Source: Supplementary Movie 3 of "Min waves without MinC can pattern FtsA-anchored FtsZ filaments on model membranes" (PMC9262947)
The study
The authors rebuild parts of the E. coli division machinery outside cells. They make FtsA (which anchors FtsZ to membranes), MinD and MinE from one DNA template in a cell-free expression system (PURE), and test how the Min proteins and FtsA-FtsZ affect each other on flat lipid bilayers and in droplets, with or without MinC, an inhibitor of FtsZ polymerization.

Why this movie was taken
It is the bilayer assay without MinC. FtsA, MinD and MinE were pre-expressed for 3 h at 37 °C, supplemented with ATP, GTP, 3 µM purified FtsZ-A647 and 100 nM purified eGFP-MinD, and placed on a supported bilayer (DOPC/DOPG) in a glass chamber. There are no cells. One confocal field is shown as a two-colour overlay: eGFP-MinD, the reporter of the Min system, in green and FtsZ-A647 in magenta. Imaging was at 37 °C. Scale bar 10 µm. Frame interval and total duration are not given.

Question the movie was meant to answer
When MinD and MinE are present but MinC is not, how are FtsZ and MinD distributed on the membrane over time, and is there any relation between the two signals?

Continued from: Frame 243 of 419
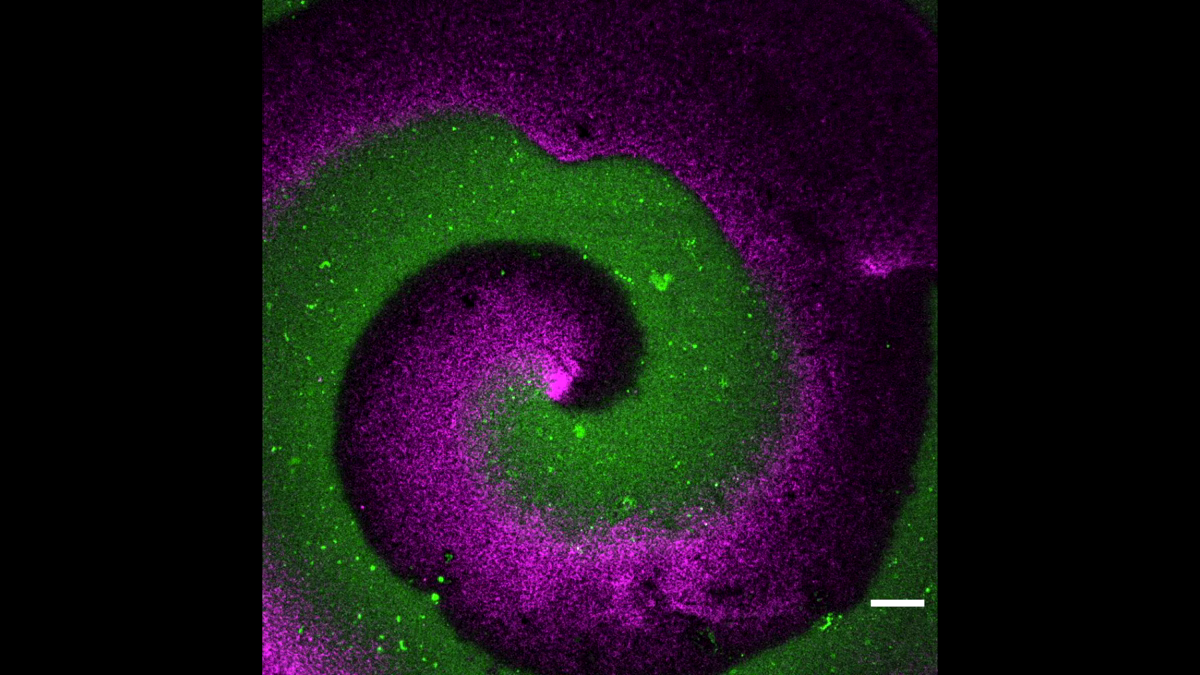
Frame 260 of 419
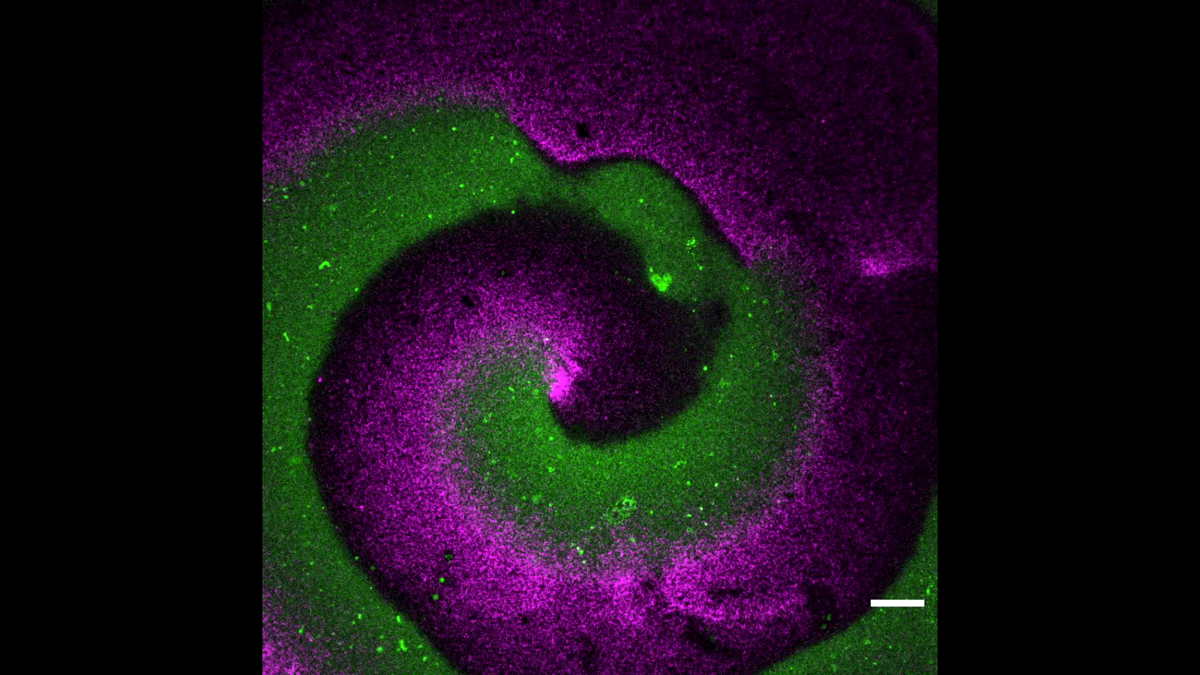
The MinDE spiral is now losing MinD from both sides of its outer arm, so that arm may soon be cut. Its rear advanced about 5 µm on the far side of the core but roughly 13 µm toward the outer arm, where a small MinD-poor spot appeared ahead of it and a dark pocket later extended the cleared zone. As in the earlier severing, this suggests a band primed for MinE-driven release.

Near the notch, MinD's front has stalled and partly reversed: a thin strip between MinD and dense FtsZ is now poor in both, as at a fresh rear. Only a dim MinD bridge remains below the notch, while the front still advances and displaces FtsZ on either side of this stretch.

One bright aggregate indents the surging rear, whereas the one below the core lost its MinD as the rear passed. On the outer membrane emptied earlier, FtsZ has clearly increased, extending the evidence for slow refilling.

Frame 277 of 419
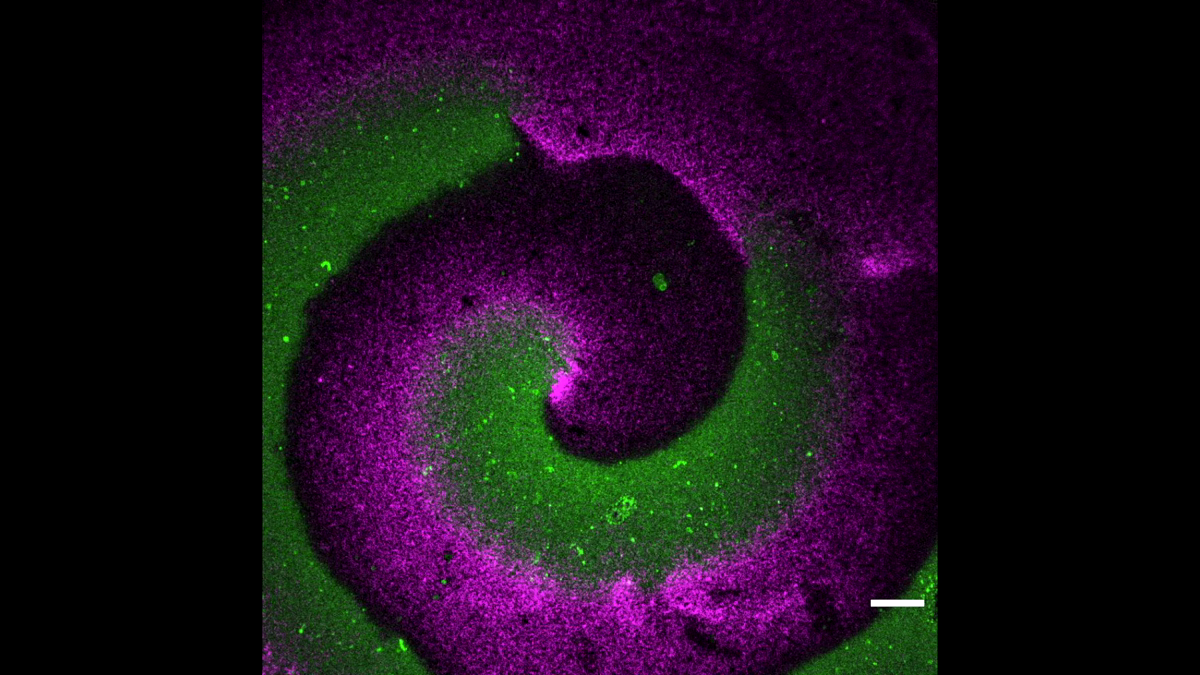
The MinDE spiral's outer arm has now been cut, as its thinning bridge suggested. MinD first left the bridge and most of the old band between the core and the stalled front, leaving a dim island that then emptied too. The rear therefore jumped almost 20 µm here but only about 4 µm on the far side of the core. This second episode again fits a band brought close to MinE-driven release almost in unison. The bright aggregate now keeps only a remnant of its MinD.

FtsZ preserves the old MinD boundary: its dense crest still lines the stalled front, while the newly emptied membrane beside it is FtsZ-poor. FtsZ evidently does not spread quickly from the crest, so refilling is probably limited by slow rebinding and assembly.

MinD's two cut ends now lie at either end of that crest, each joining a front to a rear. Beyond them the fronts still advance and FtsZ thins, so the ends could become a new counter-rotating pair, though neither has visibly curled yet.

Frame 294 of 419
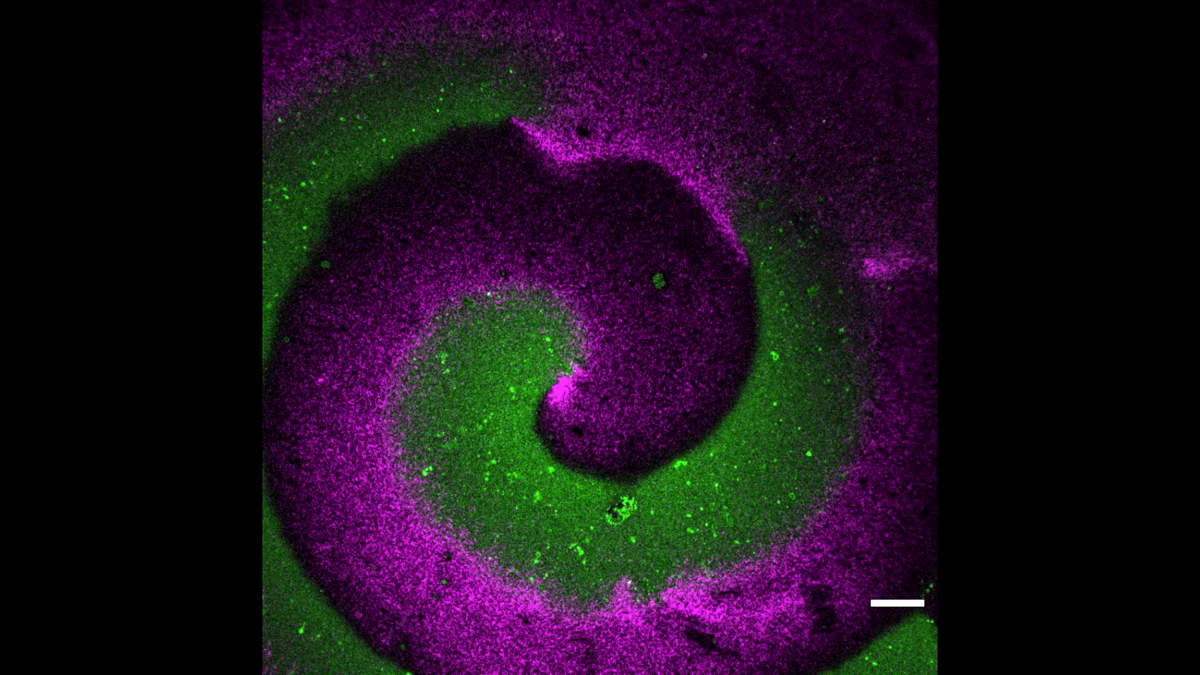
MinD's two cut ends are beginning to curl around the FtsZ crest, which strengthens the case for a new counter-rotating pair. At each end MinD is binding membrane just outside the crest's tip while FtsZ thins there, and on the end farther from the second core the rear has cleared up to the crest's other flank. Neither end has completed a turn.

The crest itself remains dense and nearly fixed between these new pivots. On the membrane inside it, FtsZ has risen slightly and fairly evenly rather than spreading in from the crest, which favours rebinding from solution.

Elsewhere MinD release is back to edge-driven travel: the rear moved about 2 to 5 µm, with no new bulk emptying. One aggregate on the far side kept its MinD until the rear reached it, then nearly lost it. MinD's front covered a dark, FtsZ-poor spot above the core, another case of membrane that binds MinD but apparently not FtsZ.

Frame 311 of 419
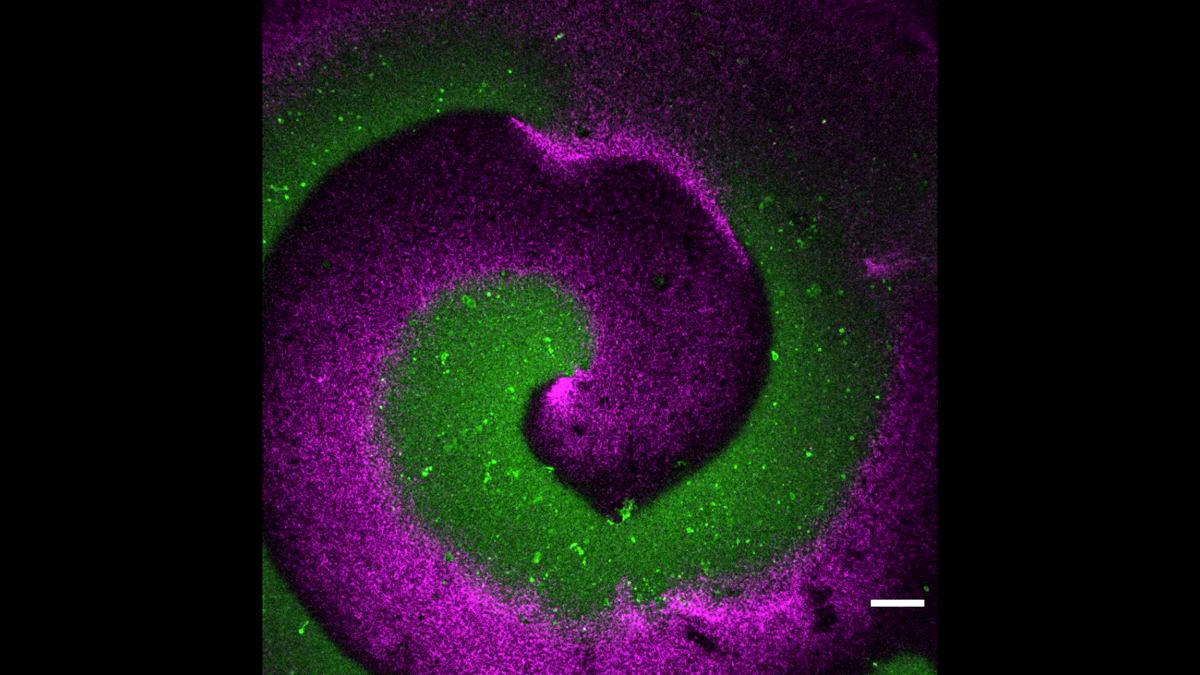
The MinDE spiral is still turning, and its release edge has again leapt to the aggregate below the core. A MinD-free pocket opened at that aggregate and widened into a pointed cusp, about 7 µm ahead of the previous rear, while the rear moved about 2 to 5 µm around most of the core. A similar cusp formed at this same aggregate about 205 frames ago, so a fixed membrane feature probably hastens MinD release once per turn.

Beyond the FtsZ crest, MinD is strongest beside the two cut ends, but a faint MinD signal is also rising across the whole outer zone, where FtsZ thins at the same time. The outer membrane is therefore probably rebinding MinD from solution as well as from curling ends. The crest stays put and dense. This still fits a counter-rotating pair, without a full turn.

The FtsZ patch at the second core has shrunk and dimmed as MinD arrived around it. That FtsZ is therefore partly displaceable, and the earlier pivot probably no longer shelters it.

A MinD-retaining aggregate inside the cleared zone has now emptied, leaving a spot poor in both proteins, like those left by earlier aggregates.

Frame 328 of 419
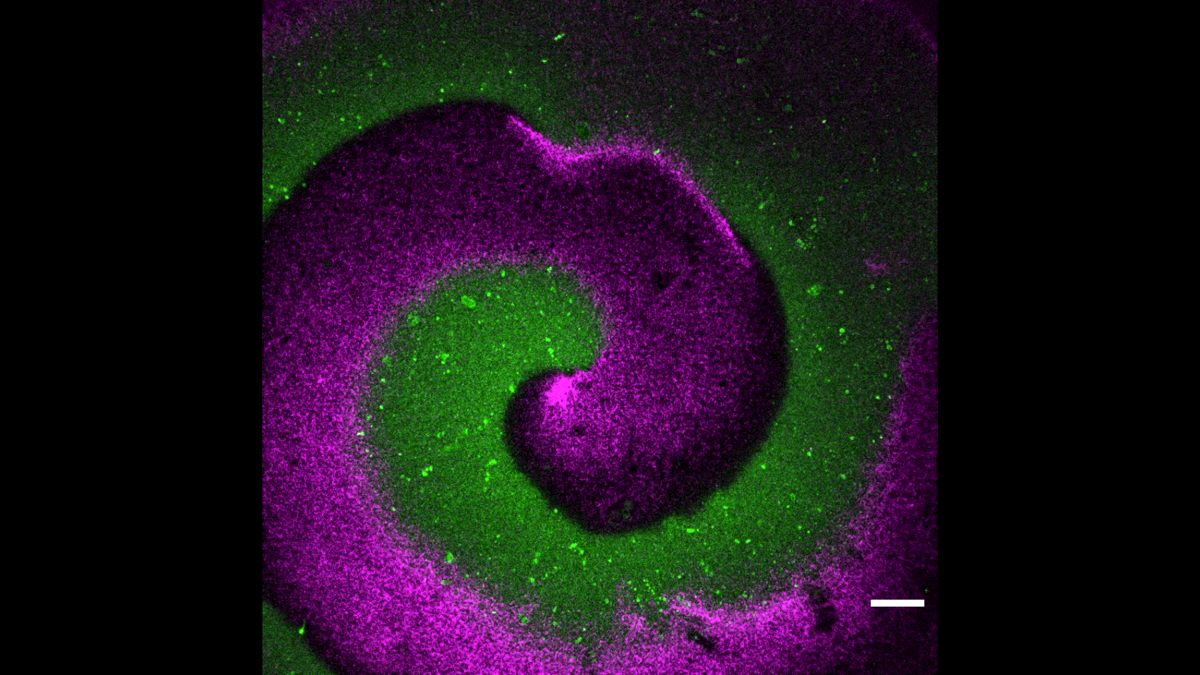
MinD keeps rising over the whole outer membrane at once, now plainly visible beyond the FtsZ crest as FtsZ fades there. This membrane emptied almost in unison earlier, so it has probably become ready to bind MinD again nearly in unison. The bright MinD spots appearing in it sit where spots stood one turn ago, so they are fixed membrane features that load and unload MinD each cycle. The broad rise makes my counter-rotating pair less certain: the gap could be filling by local rebinding as well as by curling fronts.

The crest survives but has thinned from its outer side, as expected if MinD removes FtsZ where the two meet. The second core's FtsZ patch is almost gone, so its FtsZ was largely displaceable.

Below the main core, the aggregate lost most of its MinD, then the cusp rounded out as the rear caught up on both flanks. This repeats the earlier cusp's sequence. Elsewhere the rear advanced about 2 to 4 µm, with FtsZ still sparse just behind it.

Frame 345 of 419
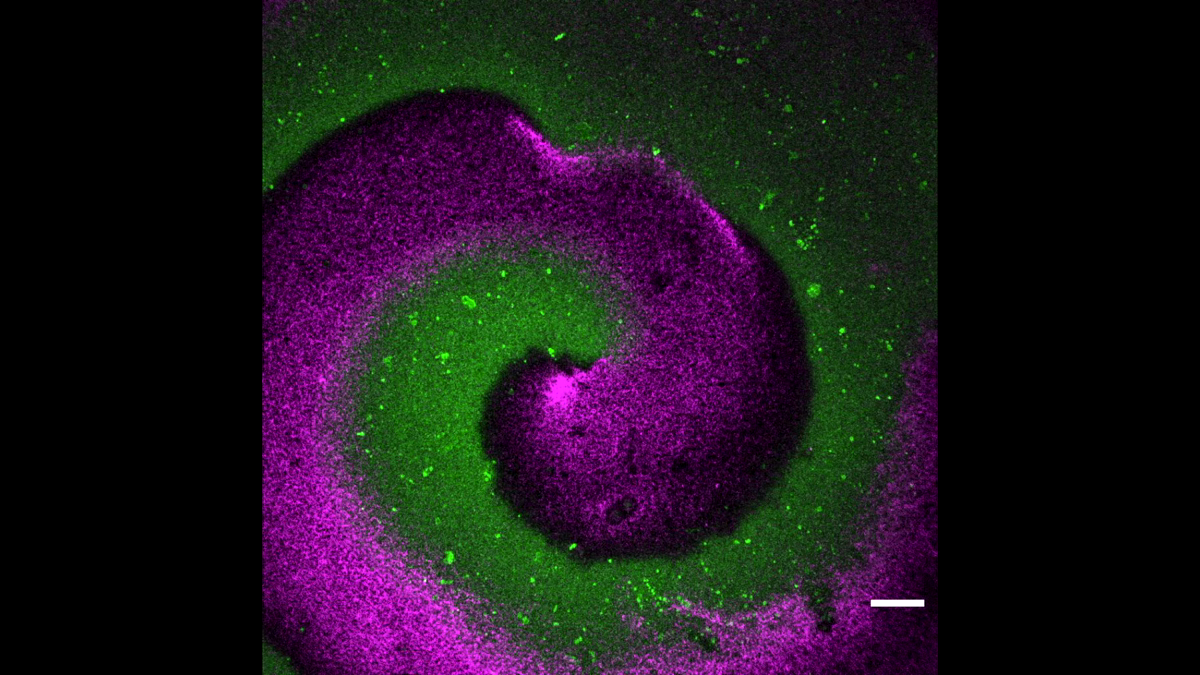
MinD is now closing over the outer side of the FtsZ crest, and FtsZ is giving way mainly in the crest's middle. The MinD signal in the outer zone has become brighter and more even. The crest's middle has faded into a diffuse MinD boundary, leaving denser FtsZ toward its two ends, where a front meets a rear. This is what a counter-rotating pair should do once its fronts join, with MinD pushing inward between two FtsZ-sheltering pivots. It partly restores that idea, although broad rebinding from solution probably still contributes.

At the main core, MinD release has climbed about 4 µm over the dense FtsZ patch, along a scalloped edge. Elsewhere the rear advanced about 2 to 5 µm without bulk emptying, and the inner front advanced about 4 to 5 µm.

FtsZ has thickened around the emptied aggregate below the core, but its centre remains poor in both proteins, supporting locally altered membrane. At the lower front, MinD is entering parts of two dark spots that lacked FtsZ, so those areas can also bind MinD.

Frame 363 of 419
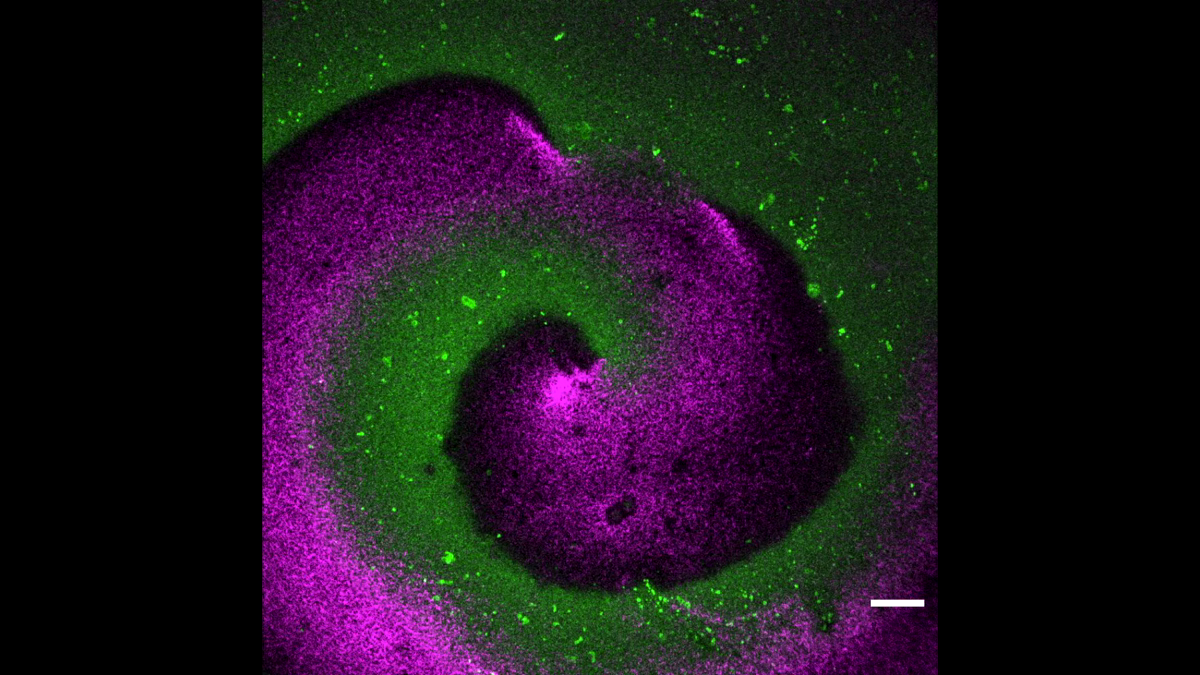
MinD release has surged into the old, dim outer band again, while the spiral keeps turning on its core. The rear advanced about 3 to 7 µm elsewhere but nearly 10 µm here, mostly late, leaving a pointed lobe and a MinD strip only about half as wide. As before the two earlier cuts, this band is probably nearing MinE-driven release almost in unison, though it is still intact.

Beyond the core, MinD has spread inward through the crest's faded middle, leaving FtsZ dense at its two ends. That supports two FtsZ-sheltering pivots. The inner front approaches from the other side, so the FtsZ corridor between them is being thinned from both sides.

On the core's far side, an aggregate emptied and became a small MinD-poor hole a few micrometres ahead of the rear, beside a new cusp, suggesting that some aggregate sites trigger early release. At the lower front, MinD has displaced most of the streaky FtsZ remnant.

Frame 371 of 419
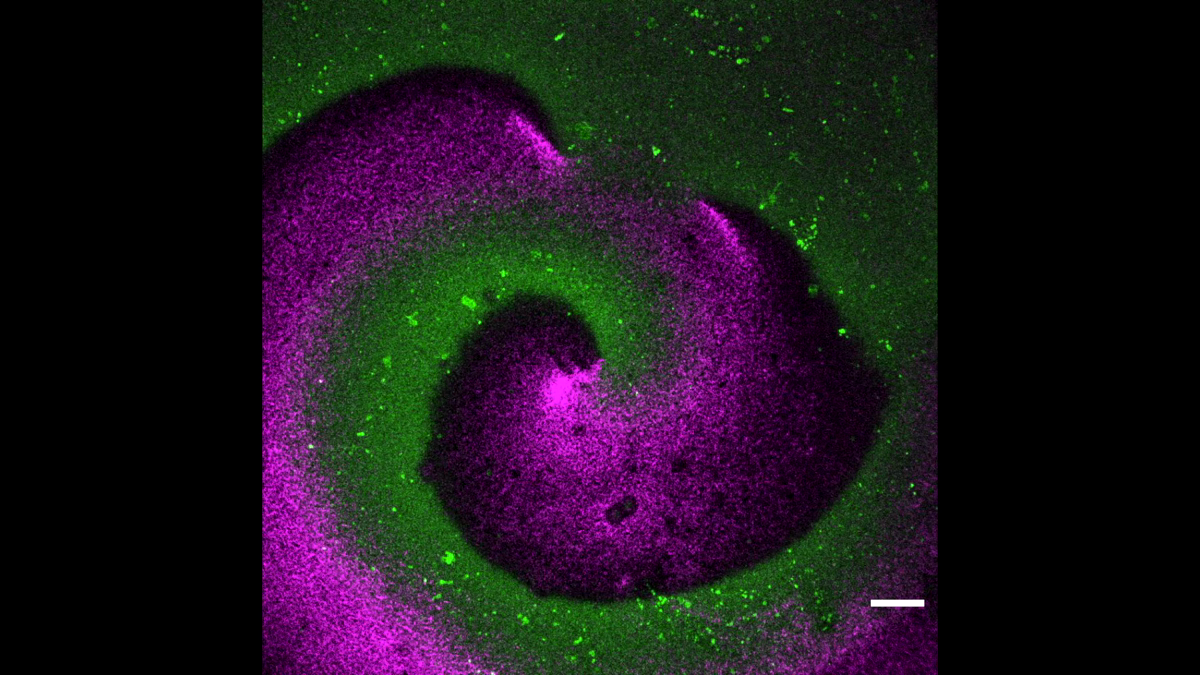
MinD release remains edge-driven, and the old outer band has not yet been cut. The rear moved about 5 µm into it, turning the lobe into a point, against about 4 µm on the core's far side and 2 µm below. FtsZ beyond the remaining strip has also dimmed, so MinD binding probably continues at the strip's other edge even as MinE erodes it.

The small MinD-poor hole on the far side has been absorbed into the rear, whose cusp now lies there. This favours early release at that former aggregate site pulling the rear locally forward. Another small dark spot has appeared ahead of the rear, beside an aggregate above the core.

Between the former crest's two ends, FtsZ has faded further as the inner MinD front approaches the outer zone. MinD there is still dim, so the corridor is nearly closed by displacement, while dense FtsZ persists at both ends and at the core. That fits FtsZ sheltering at pivots.

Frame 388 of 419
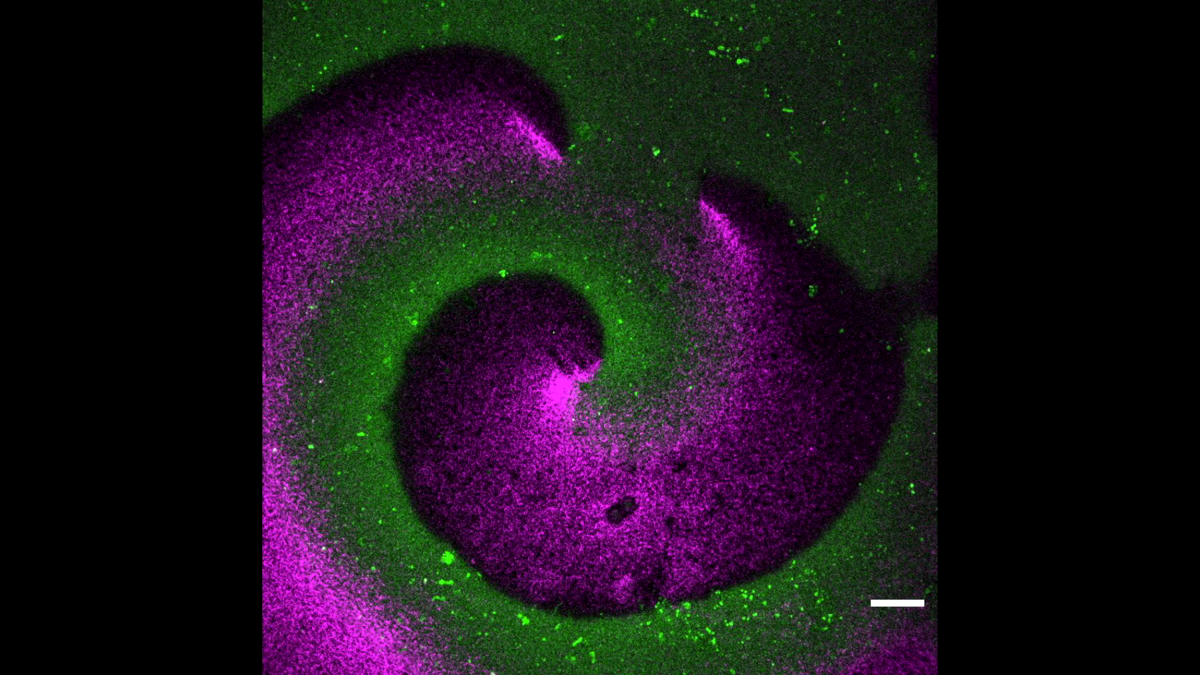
MinD has been released right through the old outer band, cutting it as its thinning suggested. The change came in the last image update: a MinD-free corridor opened from above the pointed lobe to the field's edge, where another emptied area has appeared. The lobe itself advanced only about 3 µm, so near-simultaneous MinE-driven release again explains the cut better than edge travel. FtsZ is still sparse in the corridor.

The former crest's two ends now look more clearly like opposite pivots. Their rears moved outward about 4 to 5 µm, and MinD-free lobes curl around the outer tips of the FtsZ patches, which stay dense and fixed. Between them FtsZ has thinned further, and dim MinD now nearly bridges the inner arm to the outer zone.

Around the main core, the rear advanced about 5 to 7 µm on the far side. It absorbed the dark spot above the core, whose neighbouring aggregate then lost its MinD, and smoothed its cusp. MinD has filled much of the lower front's dark spots.

